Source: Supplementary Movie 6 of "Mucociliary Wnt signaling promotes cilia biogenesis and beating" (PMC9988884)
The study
The authors inject frog embryos with antisense morpholinos (Mo) to knock down Wnt pathway components and examine the multiciliated cells of the skin, partly by tracking how whole embryos move on agarose, a read-out of the work done by skin cilia.

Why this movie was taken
It belongs to a set comparing control and knockdown embryos, treated with either the phosphatase inhibitor okadaic acid or its solvent DMSO. Here embryos received morpholinos against both ccny and ccnyl1 (cyclin Y and its close homologue; label "ccny/l1 Mo") and DMSO only. Ten anaesthetised tailbud embryos, probably about stage 32, lie on a 1% agarose gel in a single greyscale panel. Coloured dots and lines are manual tracking marks, one track per embryo, added afterwards; they are not fluorescence, and some colours are used twice. One image per second, 20 images; printed clock 00:00 to 00:19. No scale bar.

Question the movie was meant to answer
Do embryos with ccny and ccnyl1 knocked down, given solvent only, change position over about 20 s, and how far does each go?

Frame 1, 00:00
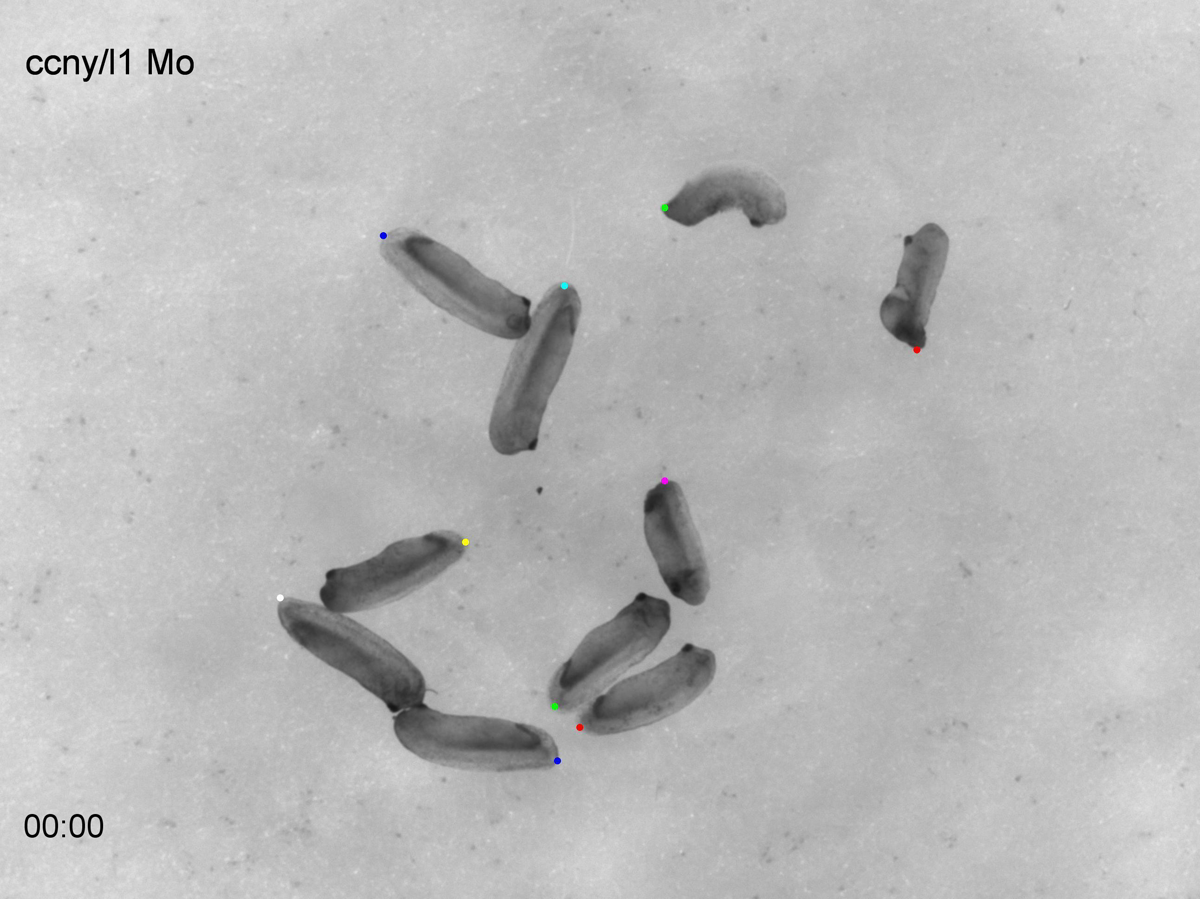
Ten anaesthetised tailbud embryos lie on agarose, with their skin cilia as the only expected motor. In Xenopus, multiciliated cells are scattered among the mucus-secreting and other cells of the epidermis, each carrying many motile cilia. Their coordinated beat normally drives fluid from head to tail, so an embryo resting on its flank glides head first. Anaesthesia suppresses muscle twitching, so smooth displacement reports ciliary work, although the cilia themselves are far too small to see here.

Cyclin Y and its homologue are known from other work to bring CDK14-family kinases to the membrane, where they phosphorylate the Wnt co-receptor LRP6. The morpholinos target both cyclins, testing whether cilia can still propel embryos without them. DMSO alone leaves phosphatases uninhibited.

At time zero most embryos are elongated, with a dark cement gland marking the ventral head and a paler tail bud at the other end, where most tracking marks sit. Two are misshapen, one strongly bent and one bulging at one end, perhaps from knockdown or injection damage. Several embryos touch, two of them at their heads, perhaps stuck by cement-gland mucus, so contact could hinder gliding. A single frame cannot show whether any cilia are beating effectively; this is the baseline for displacement.

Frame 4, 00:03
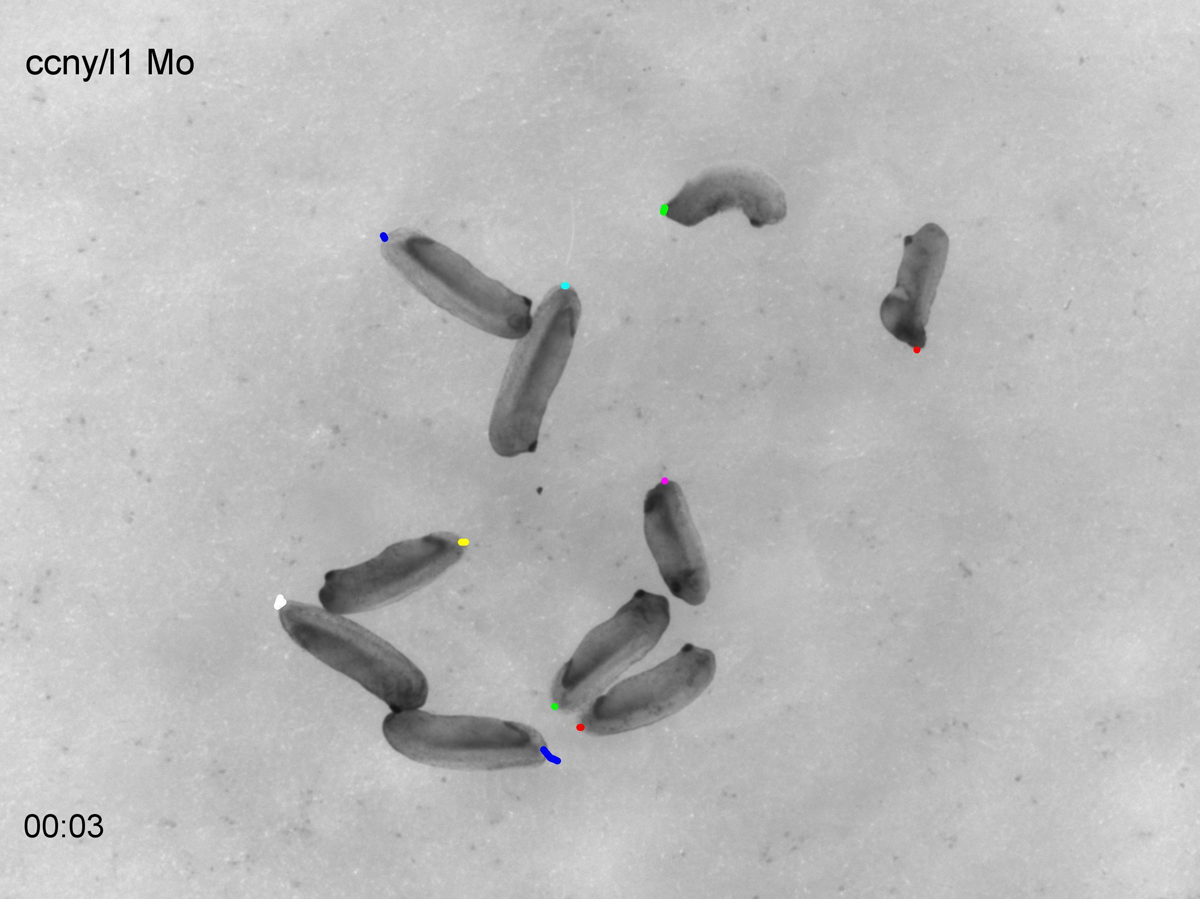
At least one knockdown embryo can still generate thrust. The lowermost embryo glides head first by 6–7% of its length in 3 s, fastest between 00:01 and 00:02, while its tail tip swings slightly toward its ventral side and its head toward its dorsal side. Its body keeps the same outline, without bending, so residual ciliary beating is a more likely motor than a muscle twitch, and the head-first direction fits a still partly head-to-tail beat.

The glider slides along the neighbour's head: the neighbour's cement gland ends up nearly 9% of a body length further back along the glider's flank. The narrow gap between the heads closes by 00:02, and a fine thread beside them, possibly mucus, disappears. The neighbour moves head first by 1–2% and its body tips by about 2 degrees, then partly back. So the contact still slips, though adhesion could already load or steer the glider.

Most others barely move, including both misshapen ones. One of the pair near the glider's tail turns by about 2 degrees, head toward its ventral side, and creeps 1% forward; two others creep about 1%. Weak or poorly coordinated cilia could explain this, but so could adhesion to the gel.

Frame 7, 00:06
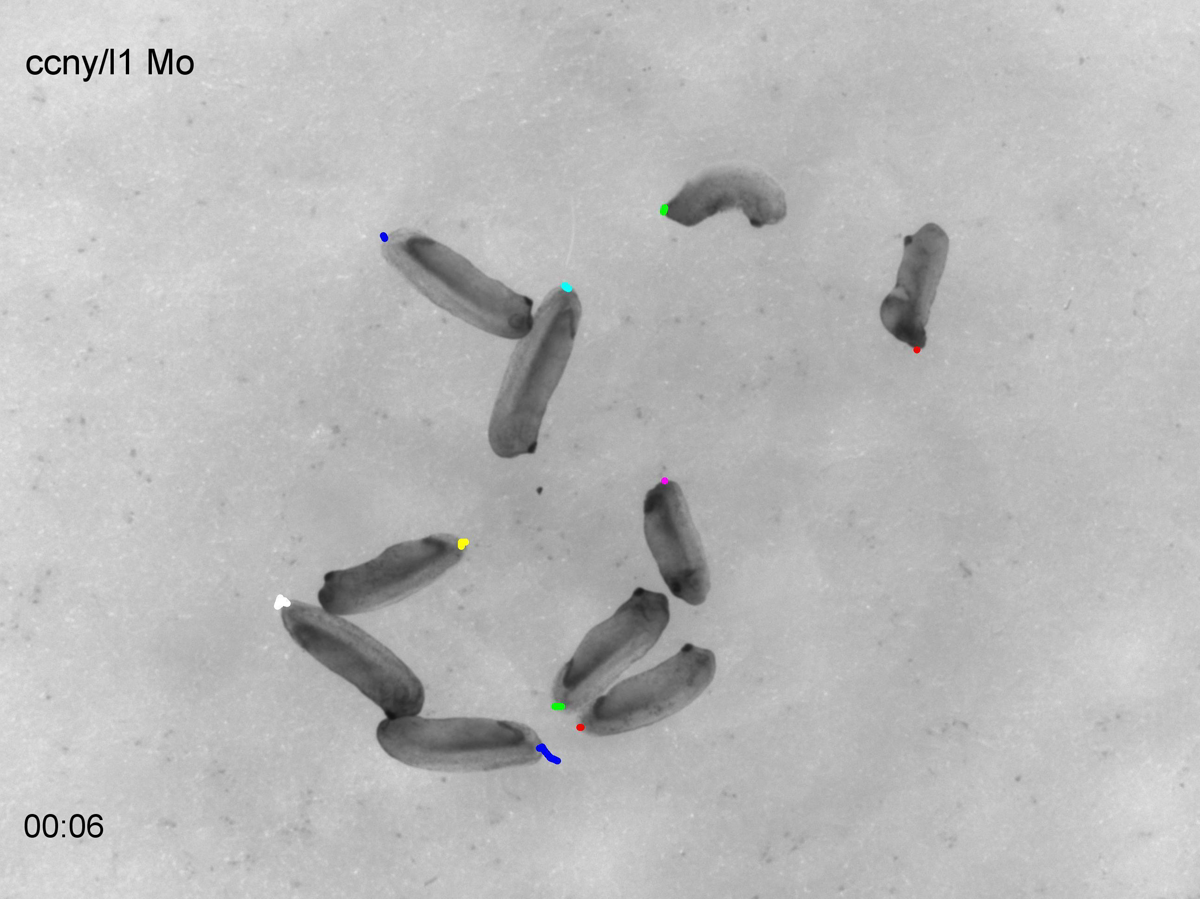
The one clearly gliding knockdown embryo is losing speed and starting to turn. The lowermost embryo moves head first by another 3% of its length in these 3 s, about half its earlier advance, and slows from about 1.5% to just under 1% per second without stopping. Cilia work against drag in a thin fluid film with almost no inertia, so slowing means that net thrust has fallen or resistance has grown.

The touching neighbour suggests resistance matters. The glider has almost stopped slipping along the neighbour's cement gland; instead the two heads move together by about 5% of a body length, and the bodies turn about 4 degrees each in opposite directions around the contact. The neighbour is probably being dragged by mucus or cement-gland adhesion, loading the glider, although its own cilia could equally be pushing the glider's head aside. Weak, uneven ciliary beating could also explain the slowing.

One of the adjacent pair near the glider's tail keeps swinging its head away from its motionless partner and creeps just under 1% head first. Three others creep by 0.5–1%, and the misshapen embryos remain still, so effective propulsion remains rare in this group.

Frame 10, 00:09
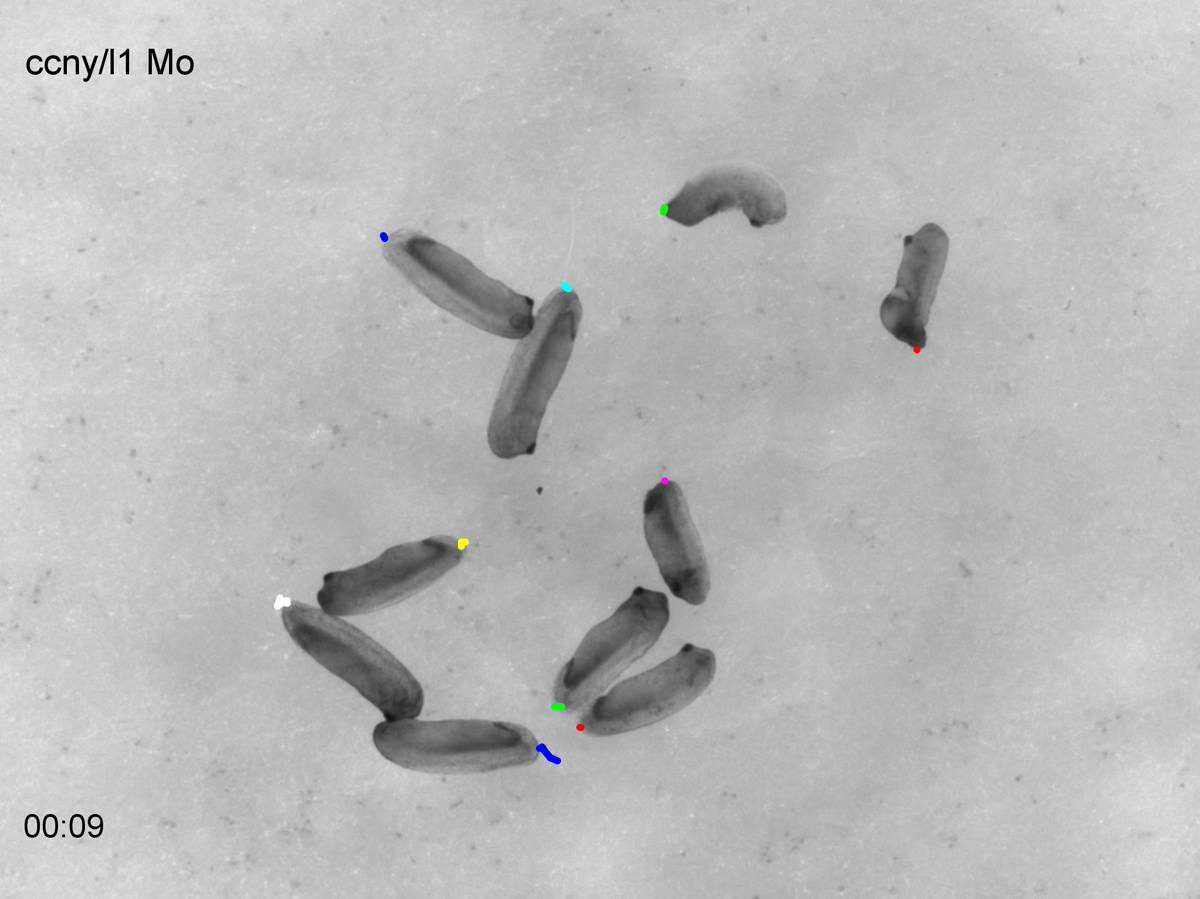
The lowermost knockdown embryo still produces a little net thrust, but its glide has decayed to a slow creep. Its body advances by about 2% of its length in these 3 s, after 6–7% and then 3% in the earlier intervals. The creep is spread over several seconds without trunk bending, which still fits weak ciliary beating better than a muscle twitch.

The neighbour's head stays in contact and follows: both heads shift the same way by about 2%, both bodies turn about another degree in opposite directions, and the glider slips past the neighbour's cement gland by 1–2%. A partly slipping, sticky mucus or cement-gland contact therefore remains a plausible brake. A thinning fluid film or a weak, poorly aligned beat would give the same slowdown.

Several other embryos creep head first by only about 0.5–0.7%, and the misshapen pair do not move at all. These two lie free of any neighbour, so contact cannot explain all the immobility; poor ciliary propulsion or adhesion to the agarose could.

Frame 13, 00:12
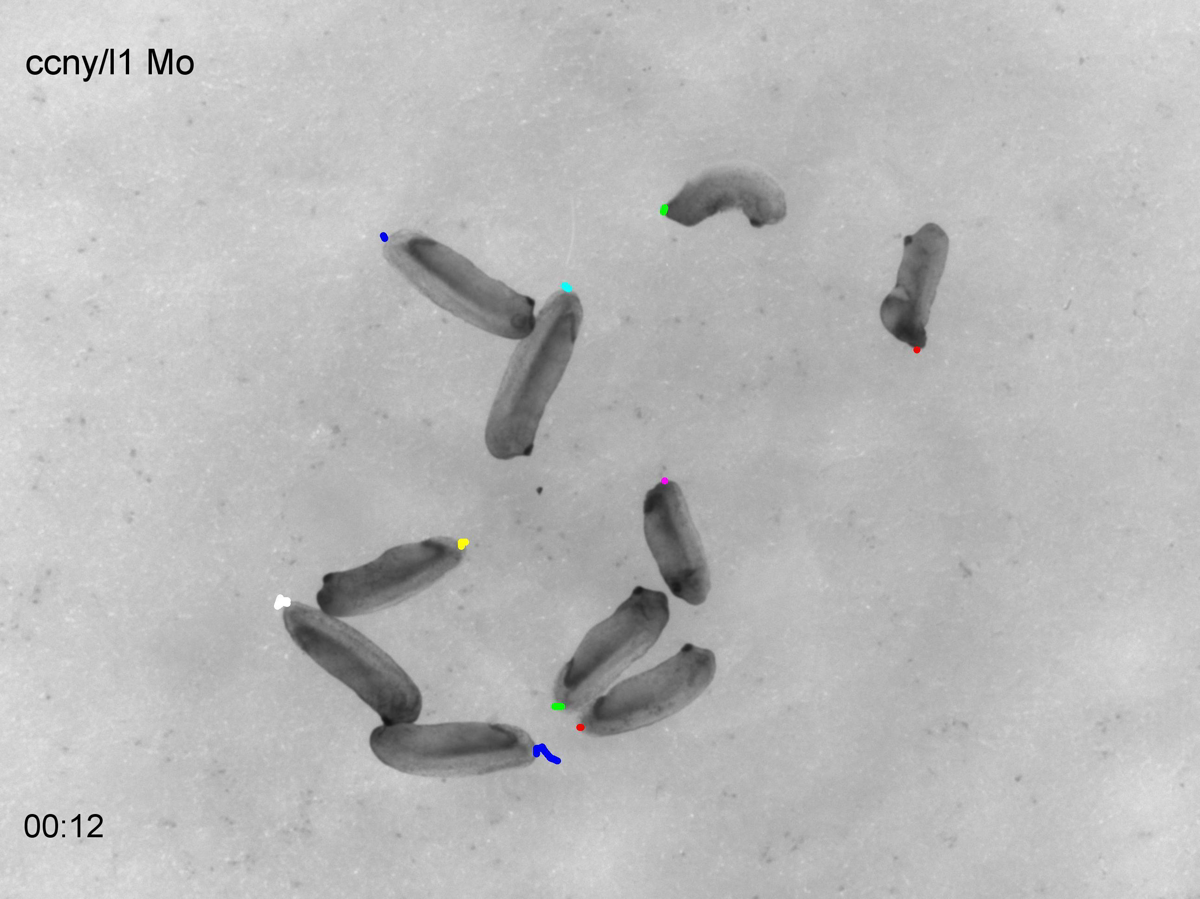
The lowermost knockdown embryo is still creeping head first at close to the last interval's pace, 1.5–2% of its length in 3 s, so a weak thrust persists. It also shifts broadside, about 3% at the head and 1% at the tail, steadily through the interval and away from the neighbour touching its head. A well-aligned head-to-tail beat would not by itself drive sideways motion, so an outside force or uneven ciliary drive probably contributes.

The neighbour's head moves with it by about 3% while its tail hardly moves, so its body turns by about 2 degrees. The glider now barely slips along the neighbour's cement gland, as if the two had locked, which strengthens the case for mechanical coupling. The glider may pull the neighbour through sticky mucus or the cement gland, or the neighbour's own weak cilia may push the glider aside.

The lower embryo of the upper pair creeps about 1% head first and turns by 1–2 degrees, head and tail swinging opposite ways. Other creeps stay near 0.5% or less, and both misshapen embryos stay in place.

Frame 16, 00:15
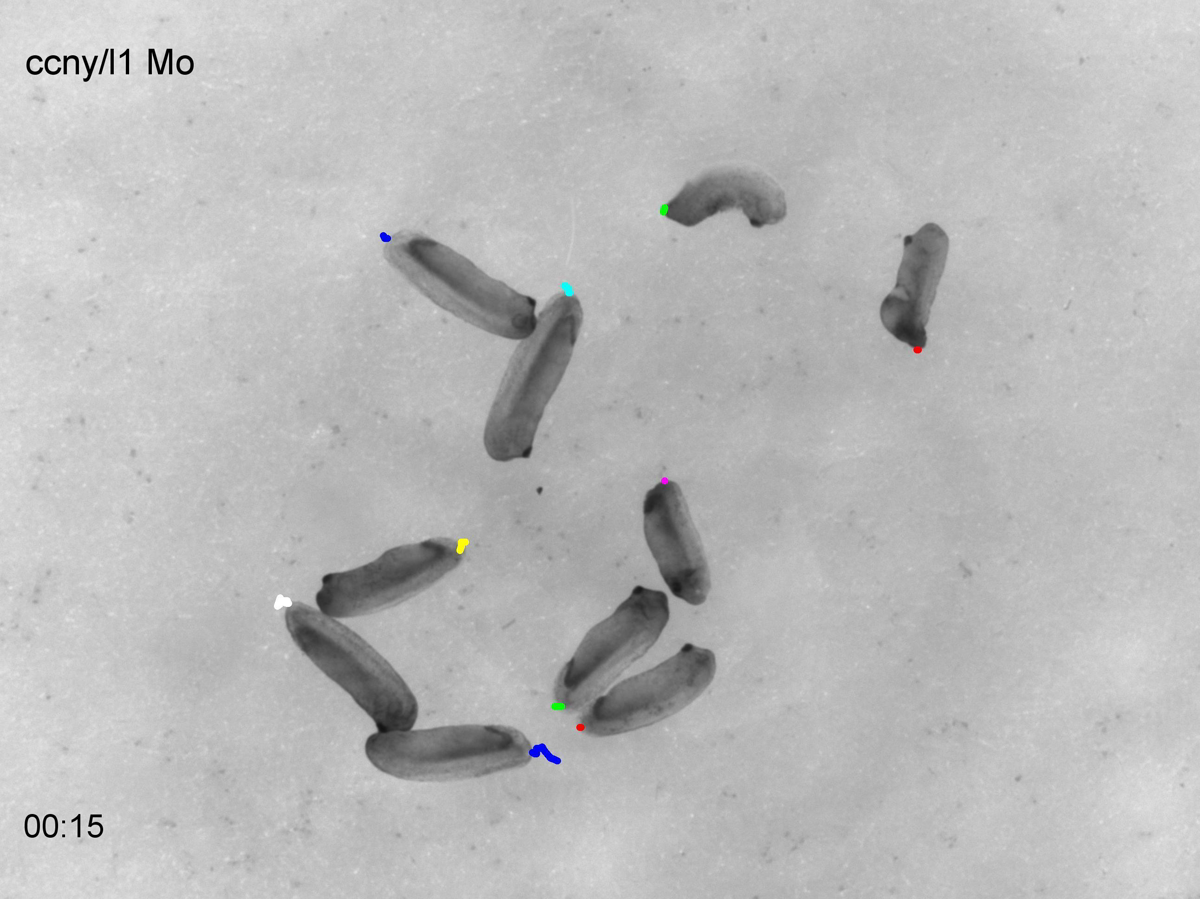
The lowermost knockdown embryo still produces weak forward thrust, creeping head first by about another 2% of its length. Its head swings away from the touching neighbour by about 5% at the tip, while its tail tip keeps nearly the same lateral position, and the turn speeds up each second toward 00:15. The neighbour's head follows, still in contact, and its body turns by about 4 degrees against the glider's 3. The neighbour's cement gland does not slip along the glider at all, so the heads move as if stuck together. The glider may drag its neighbour through sticky mucus or the cement gland, or the neighbour's own ciliary push may deflect the glider; motion alone cannot say which embryo drives the pair.

The lower embryo of the upper pair moves head first by about 1%, as in the last interval, and its partner and the embryo above the neighbour's tail creep by about 0.5–0.7%. These shifts are spread over the interval rather than shared in one moment, which favours slow propulsion by each embryo over a single disturbance of the fluid film. The embryos beside the glider's tail and both misshapen ones show no clear displacement.

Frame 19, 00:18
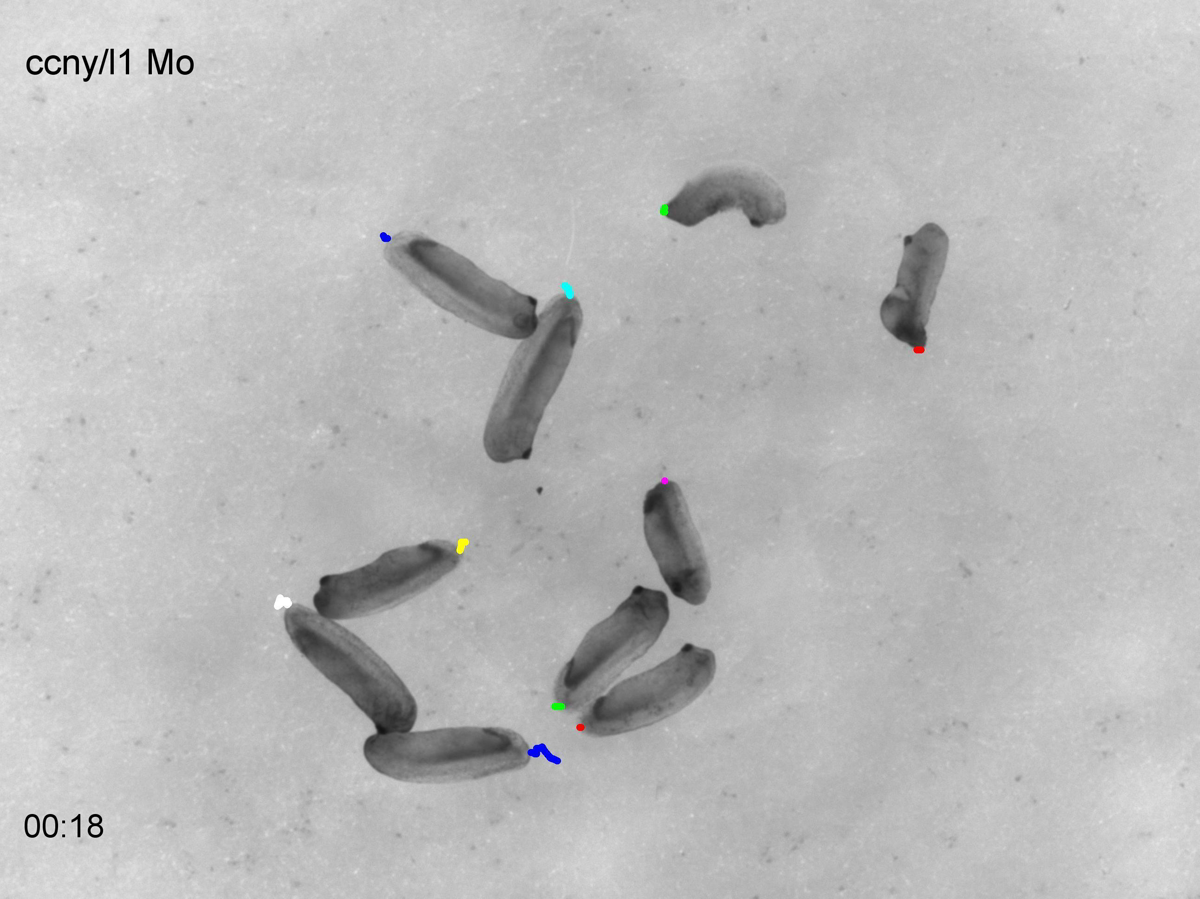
The lowermost knockdown embryo's glide has almost run out. It creeps head first by only about 1% of its length, with a similar sideways shift of its whole body, mostly by 00:17. The turning of the joined heads, which had been speeding up, stops after 00:16: the neighbour's body swings back by about half a degree, although its head stays stuck to the glider. Over 18 s the glider has advanced about 16% of its length, some two fifths of it in the first 3 s, which suggests residual ciliary thrust that drag or adhesion now nearly balances.

The embryo above the neighbour's tail speeds up as this happens. After 00:16 it glides head first at about 0.8% of its length per second, about 2% in these 3 s, with no bending. Its head rests against the neighbour's tail, which shifts in the direction it is heading, so it is probably pushing that tail and helping to reverse the neighbour's turn. Its own ciliary beating could drive this late, smooth glide.

The upper pair still creep head first by about 0.5–0.8%, and the remaining embryos, including both misshapen ones, stay in place. Propulsion is weak across this group.

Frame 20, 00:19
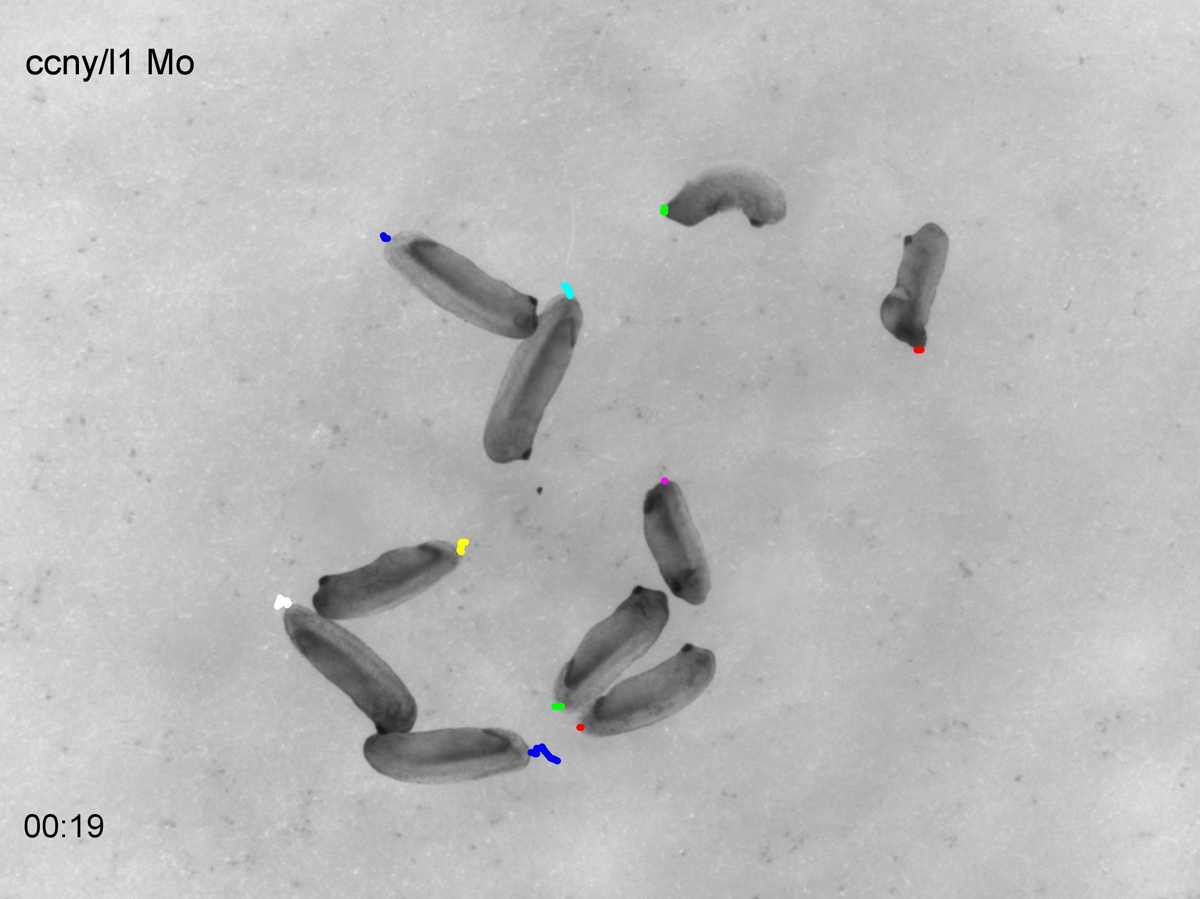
Only one knockdown embryo still clearly glides in this last second. The embryo above the neighbour's tail advances head first by another 0.6% of its length, nearly the same pace as after 00:16, and has now covered about 6%, a third of it in the last 3 s. A speed gained late, without bending, fits ciliary thrust that has partly overcome adhesion, though its head still presses on the neighbour's tail. The lowermost embryo makes almost no advance while its tail drifts slightly sideways, and its neighbour stays in contact at the head, turning back by only a fraction of a degree; any remaining thrust is balanced by drag and adhesion.

Over 19 s, the lowermost embryo advanced about a sixth of a body length. The upper pair and one of the pair near its tail crept about 3–6%, while four embryos, including both misshapen ones, did not advance. Head-first propulsion is thus not completely lost, while the group result fits weak or poorly coordinated cilia; sticking to the gel could add to it.

